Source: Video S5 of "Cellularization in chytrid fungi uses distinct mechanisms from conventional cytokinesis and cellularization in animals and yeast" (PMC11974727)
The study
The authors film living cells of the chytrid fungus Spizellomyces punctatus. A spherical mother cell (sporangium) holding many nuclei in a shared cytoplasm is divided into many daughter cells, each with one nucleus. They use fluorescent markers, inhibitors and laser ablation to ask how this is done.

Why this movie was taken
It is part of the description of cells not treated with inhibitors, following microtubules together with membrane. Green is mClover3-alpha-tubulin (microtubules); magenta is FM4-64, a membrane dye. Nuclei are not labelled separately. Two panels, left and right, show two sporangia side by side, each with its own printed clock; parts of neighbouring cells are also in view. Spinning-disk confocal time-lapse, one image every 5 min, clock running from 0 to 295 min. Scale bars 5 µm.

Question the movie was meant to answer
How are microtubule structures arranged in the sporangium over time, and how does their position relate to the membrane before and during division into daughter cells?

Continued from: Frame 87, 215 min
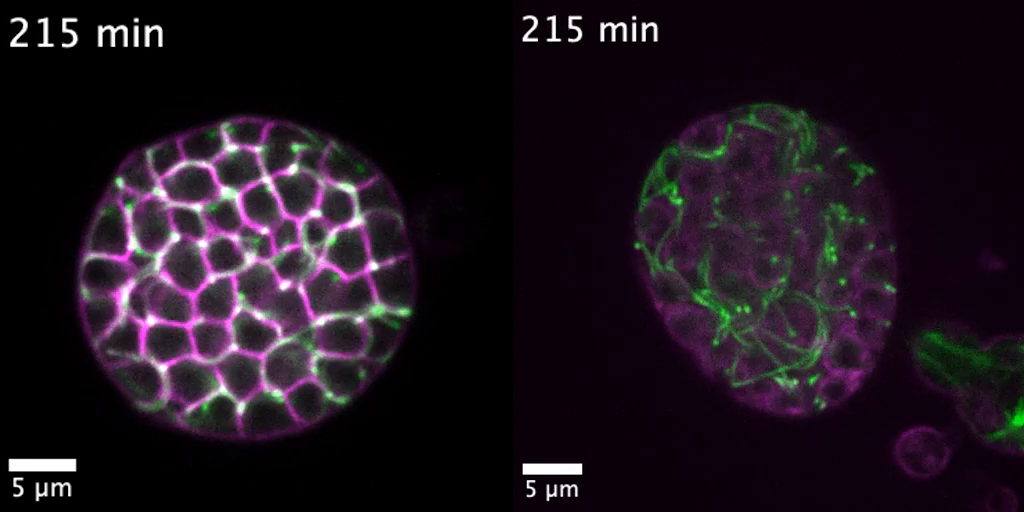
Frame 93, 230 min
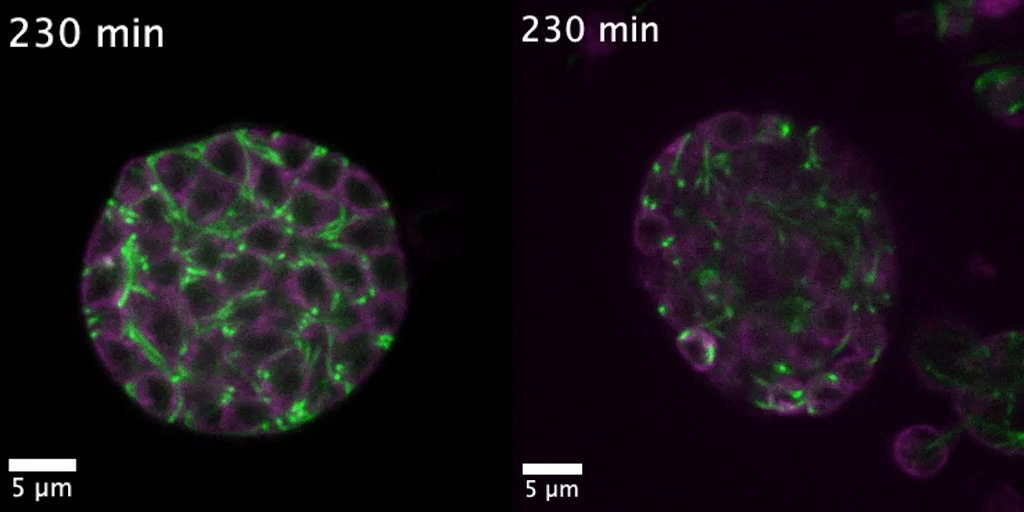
The left sporangium's daughters have now made the collective transition that the right cell made at about 200 min, probably separating and rounding up as they mature. FM4-64 borders stayed sharp through 225 min, while tubulin thickened along some of them. By 230 min the borders are dim and broad, with rounded, nucleus-sized outlines preserved. Tubulin has meanwhile redistributed into dots, often in clusters, and bright bundles between daughters, as expected of axonemes cut at different angles. In both cells this follows the start of extensive cleavage by about 80-85 min, suggesting a timed, sporangium-wide maturation step. Membrane separation, uptake or dye loss could each explain the dimming.

The right sporangium's daughters keep rearranging: long parallel axonemes and rows of dots at 220 min give way to other curved bundles at 225 min, then mostly shorter segments and dots. A few peripheral daughters now have brighter FM4-64 outlines, one partly ringed by tubulin, possibly a wrapped flagellum. Neither sporangium has emptied.

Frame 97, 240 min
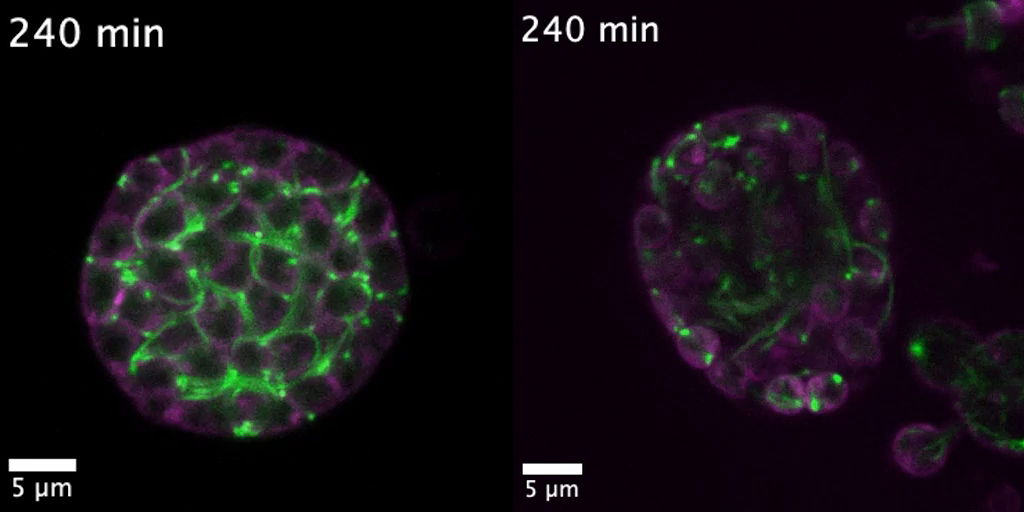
The left sporangium's daughters are now behaving as separate cells, as the right cell's did after its transition. By 235 min tubulin forms branching tracks between rounded daughters, plus a row of short, evenly spaced parallel segments, probably neighbouring axonemes lying side by side. By 240 min thick bundles and arcs around individual daughters form a largely new arrangement. Flagella are probably sharing the narrow spaces left as daughters separate and shift, though focal movement may add to the change.

The right sporangium is loosening, and its daughters are beginning to differ. By 240 min its centre is darker with few distinct daughters, while smooth axonemes roughly 10 µm long curve past rounded ones at the edge. Fast-moving interior zoospores could blur, or some may have left. At the lower margin three daughters with bright FM4-64 outlines keep their places from 235 to 240 min, each with thick tubulin patches or short curves inside the outline, two of them with patches on opposite sides. A coiled axoneme cut twice would look like this. These daughters may have retracted their flagella to encyst in place, although a flagellum wrapped tightly outside is also possible. No exit is visible and the sporangium has not emptied.

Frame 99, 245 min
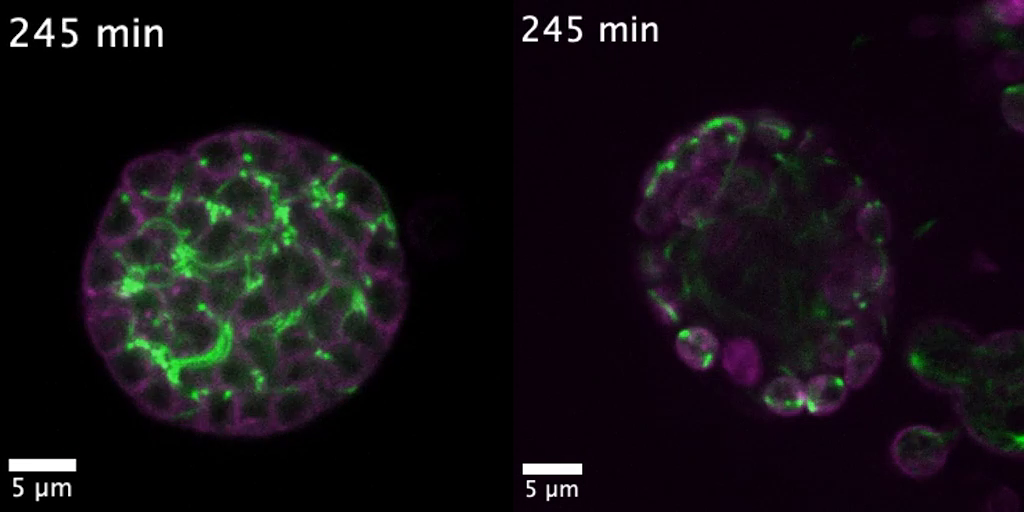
The right sporangium is probably releasing zoospores, or its interior daughters are now moving too fast to be resolved. Its centre, which still held several distinct daughters and long axonemes at 240 min, is now a dim haze crossed by faint filaments, with distinct daughters mainly along the edge. Short tubulin segments lie outside the cell, one a few µm beyond its side, and may be flagella of freed zoospores, though neighbouring sporangia could have supplied them and no exit is caught. The tubulin-rich daughters at the lower margin hold their places, so some remain behind. Between them lies a body about 3-4 µm across, evenly filled with FM4-64 and almost free of tubulin, slightly inward of where an outlined daughter lay at 240 min. It may be a daughter cut through its membrane or one that has moved in; damage is possible but not needed to explain one view.

The left sporangium's daughters stay packed while their flagella are rearranged again: branching tracks give way to clusters of dots, probably bundled axonemes cut crosswise, and one thick bundle curves around a daughter. Flagella therefore still share the gaps between daughters, and this cell has not emptied.

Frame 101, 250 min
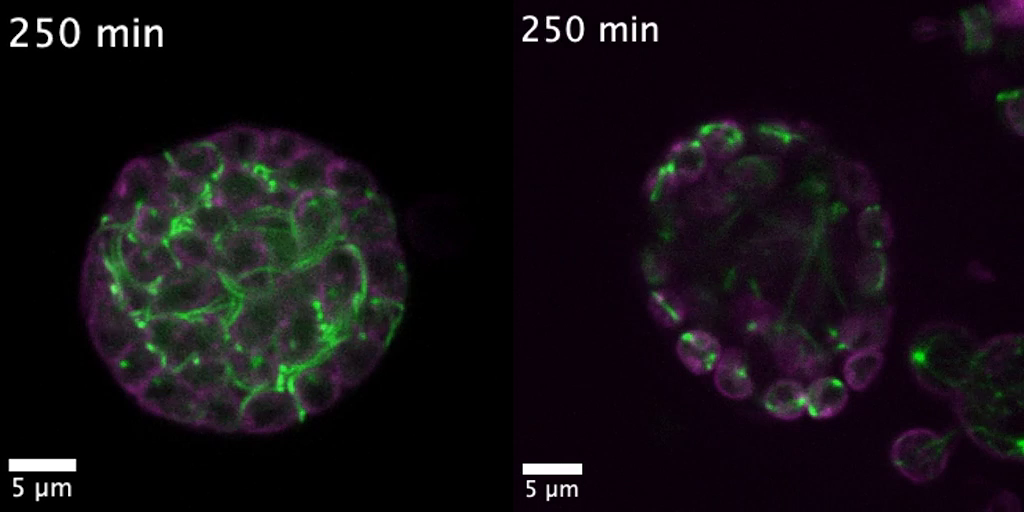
The right sporangium's interior has probably lost zoospores or gained room for the remaining ones to move. Thin, fairly straight filaments, some about 10 µm long, now fan across the dim centre from a shared region near one side, with only a few hazy daughters among them. They look like flagella extending through open space, where earlier ones were bent between packed cells. Daughters still line the wall, and no exit is visible, so partial release remains an inference. The body filled with FM4-64 at 245 min is gone, and an outlined daughter with tubulin at its edge lies almost where one lay at 240 min, so the filling was not a lasting change there.

The left sporangium's daughters remain packed but have rearranged with their flagella. Most dot clusters gave way to smooth parallel bundles curving around several daughters, with a few short stubs side by side. Such lengthwise views of what were dots support bundled axonemes shared between neighbouring zoospores.

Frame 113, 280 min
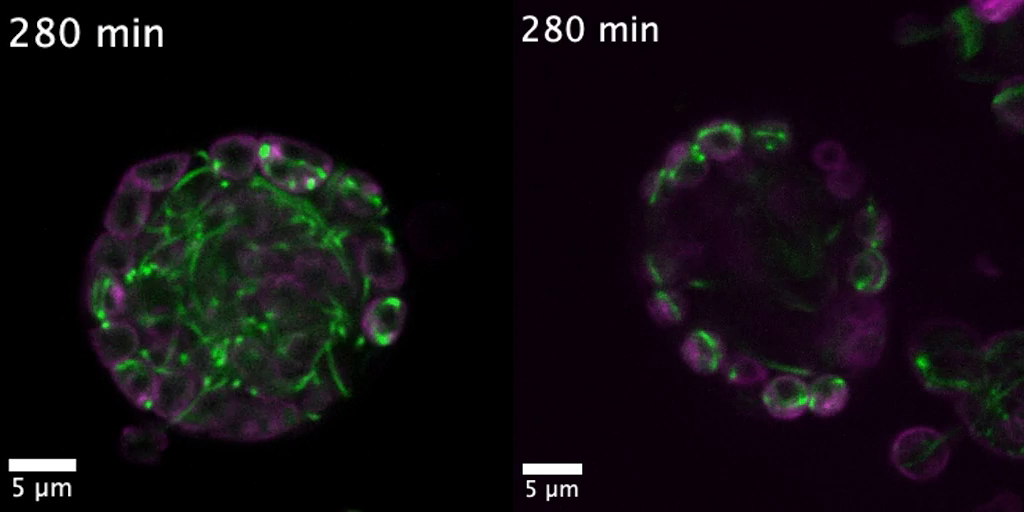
The left sporangium's daughters have entered the loosening stage that the right cell reached at about 245 min, some 45-50 min after each cell's FM4-64 transition. Through 265 min they stayed packed while shared axoneme bundles were rearranged every 5 min. By 280 min interior outlines blur among scattered filaments and dots, while daughters along the wall stay sharp, probably because inner zoospores have begun moving actively. A small FM4-64-stained body lies just outside at 265 and again at 280 min, but no exit is caught.

The right sporangium's centre stays dim, with only faint filaments and haze, which supports at least partial release. Several wall-side daughters hold position throughout, with bright FM4-64 and curved tubulin around or inside them; a left-cell daughter has looked similar since 270 min. Their persistence while others move strengthens the reading that they are encysting in place with coiled, retracted axonemes. In this species the cilium is retracted within the first hour, before wall formation (PMC7213984), and in another chytrid it lies coiled inside the cell body (PMC12659703). Externally wrapped flagella remain possible.

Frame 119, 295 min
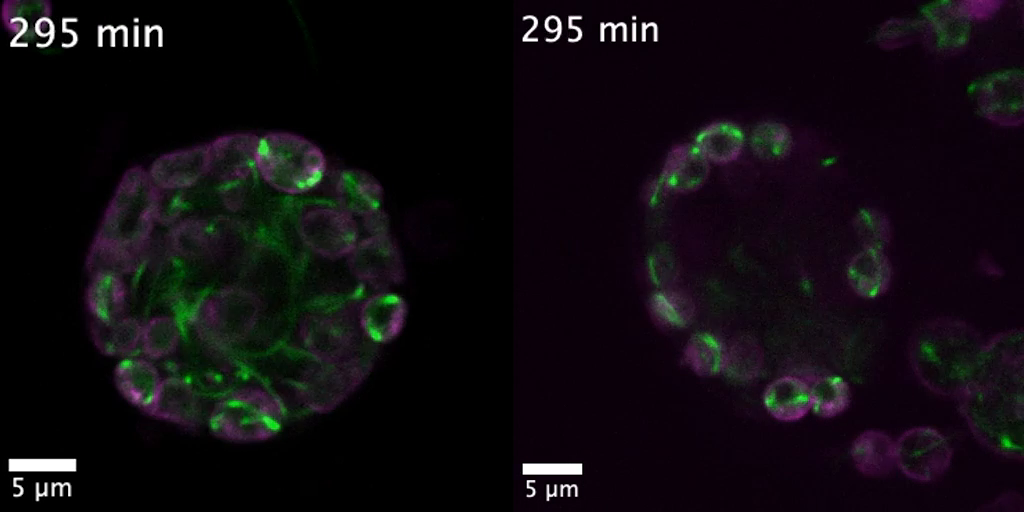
The left sporangium's zoospores have separated into mobile and settled populations, much as the right cell's did earlier. Inner daughters and their flagella take up almost entirely new positions every 5 min. By 295 min, rounded daughters lie among hazy, splayed axonemes and dark gaps, so the packing has loosened, but no exit is caught.

Several wall-side daughters stay put and brighten with curved tubulin. Two were clear at 280 min, and others at the lower margin joined them from 285 min, making at least four. Because the tubulin lies within their FM4-64 outlines and persists while neighbours move, coiled, retracted axonemes in early encystment are now more likely than externally wrapped flagella, though still unproven.

The right sporangium is nearly empty in this section. Loose daughters near its upper margin disappeared by 290 min, and one inside at 290 min was gone by 295, while tubulin-rich wall-side cells remained. Motile zoospores have therefore probably left or moved out of section. A rounded cell newly beside another outside may be a settled zoospore of unknown origin.

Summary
The sporangium first multiplies nuclei in one shared cytoplasm, then builds membrane around them. Tubulin alternated between interphase arrays radiating from presumed centrosomes and brief spindles: synchronous at 5 and 85 min in the left cell and 70 min in the right, and probably, less synchronously, at 140 min in the left.

Centrosomes gathered near the surface of the right cell and FM4-64 patches formed among them (right 100-110 min; left patches from 125 min). Furrows cut inward (right by 115 min, left extensively by 145 min), branched and joined into nucleus-sized polygons by about 150 min (right) and 180 min (left), with many foci on the partitions. Tubulin next lengthened along daughter borders, probably as flagellar axonemes.

About 80-85 min after extensive cleavage began, each cell's sharp borders dimmed together (right 195-200 min, left 230 min), and rounded daughters shifted among bundled flagella. Packing loosened about 45-50 min later. By 295 min the right cell was nearly empty in this section, probably through release, although no exit was caught. Some tubulin-rich daughters remained at the wall in both cells.

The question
The movie answers this partly. Arrangement over time is clear: centrosomal arrays (0 min) alternate with spindles (5, 70 and 85 min), and long filaments, most likely axonemes, later lie between daughters (240 min). In the right cell about half the foci lie within 2.5 µm of the surface at 100-110 min, against about a third just after mitosis, as FM4-64 patches appear; furrows follow at 115 min and carry many foci at 120 min. In the left cell, some foci meet new sheets at 145 min while others remain free, and pairing is widespread by 170-180 min.

Centrosomes therefore approach the surface before furrows ingress in the right cell, and stay associated as territories close in both. A companion film labelling the centriole protein SAS6 shows the same order. One section every 5 min cannot show whether every centrosome pairs with a furrow, or whether centrosomes position furrows or are carried by them. In other zoosporic fungi, depolymerising microtubules did not block cellularization (PMC12659703), so position need not mean that microtubules drive cleavage.

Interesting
1. Large-scale cleavage in the left cell began as the presumed spindles vanished (140 to 145 min), about 15-20 min after cortical membrane first accumulated. Mitotic exit is probably not the immediate trigger: in two H2B-labelled cells of a companion film, the last division ended about 15-20 min before furrows. A delay after membrane reaches the cortex may matter more (about 15 min in the right cell). Confidence is moderate to low. Test: image tubulin, a nuclear marker and membrane every 30 s and block mitotic exit.

2. FM4-64 borders dimmed across all daughters within 5-10 min, after a similar delay in both cells. Both H2B-labelled cells of the companion film show a comparable drop about 90-105 min after furrows, so it is not peculiar to the tubulin strain. This could be a shared maturation signal that separates daughters. I am confident of the timing but not the cause, since dye loss or uptake could contribute. Test: use a genetically encoded membrane marker, an extracellular dye and photobleaching between daughters.

3. Wall-side daughters stayed put with curved tubulin inside while others moved or disappeared. They may be retracting flagella and encysting in place. Confidence is moderate to low. Test: volumetric imaging with a cell-wall stain, following their later growth.

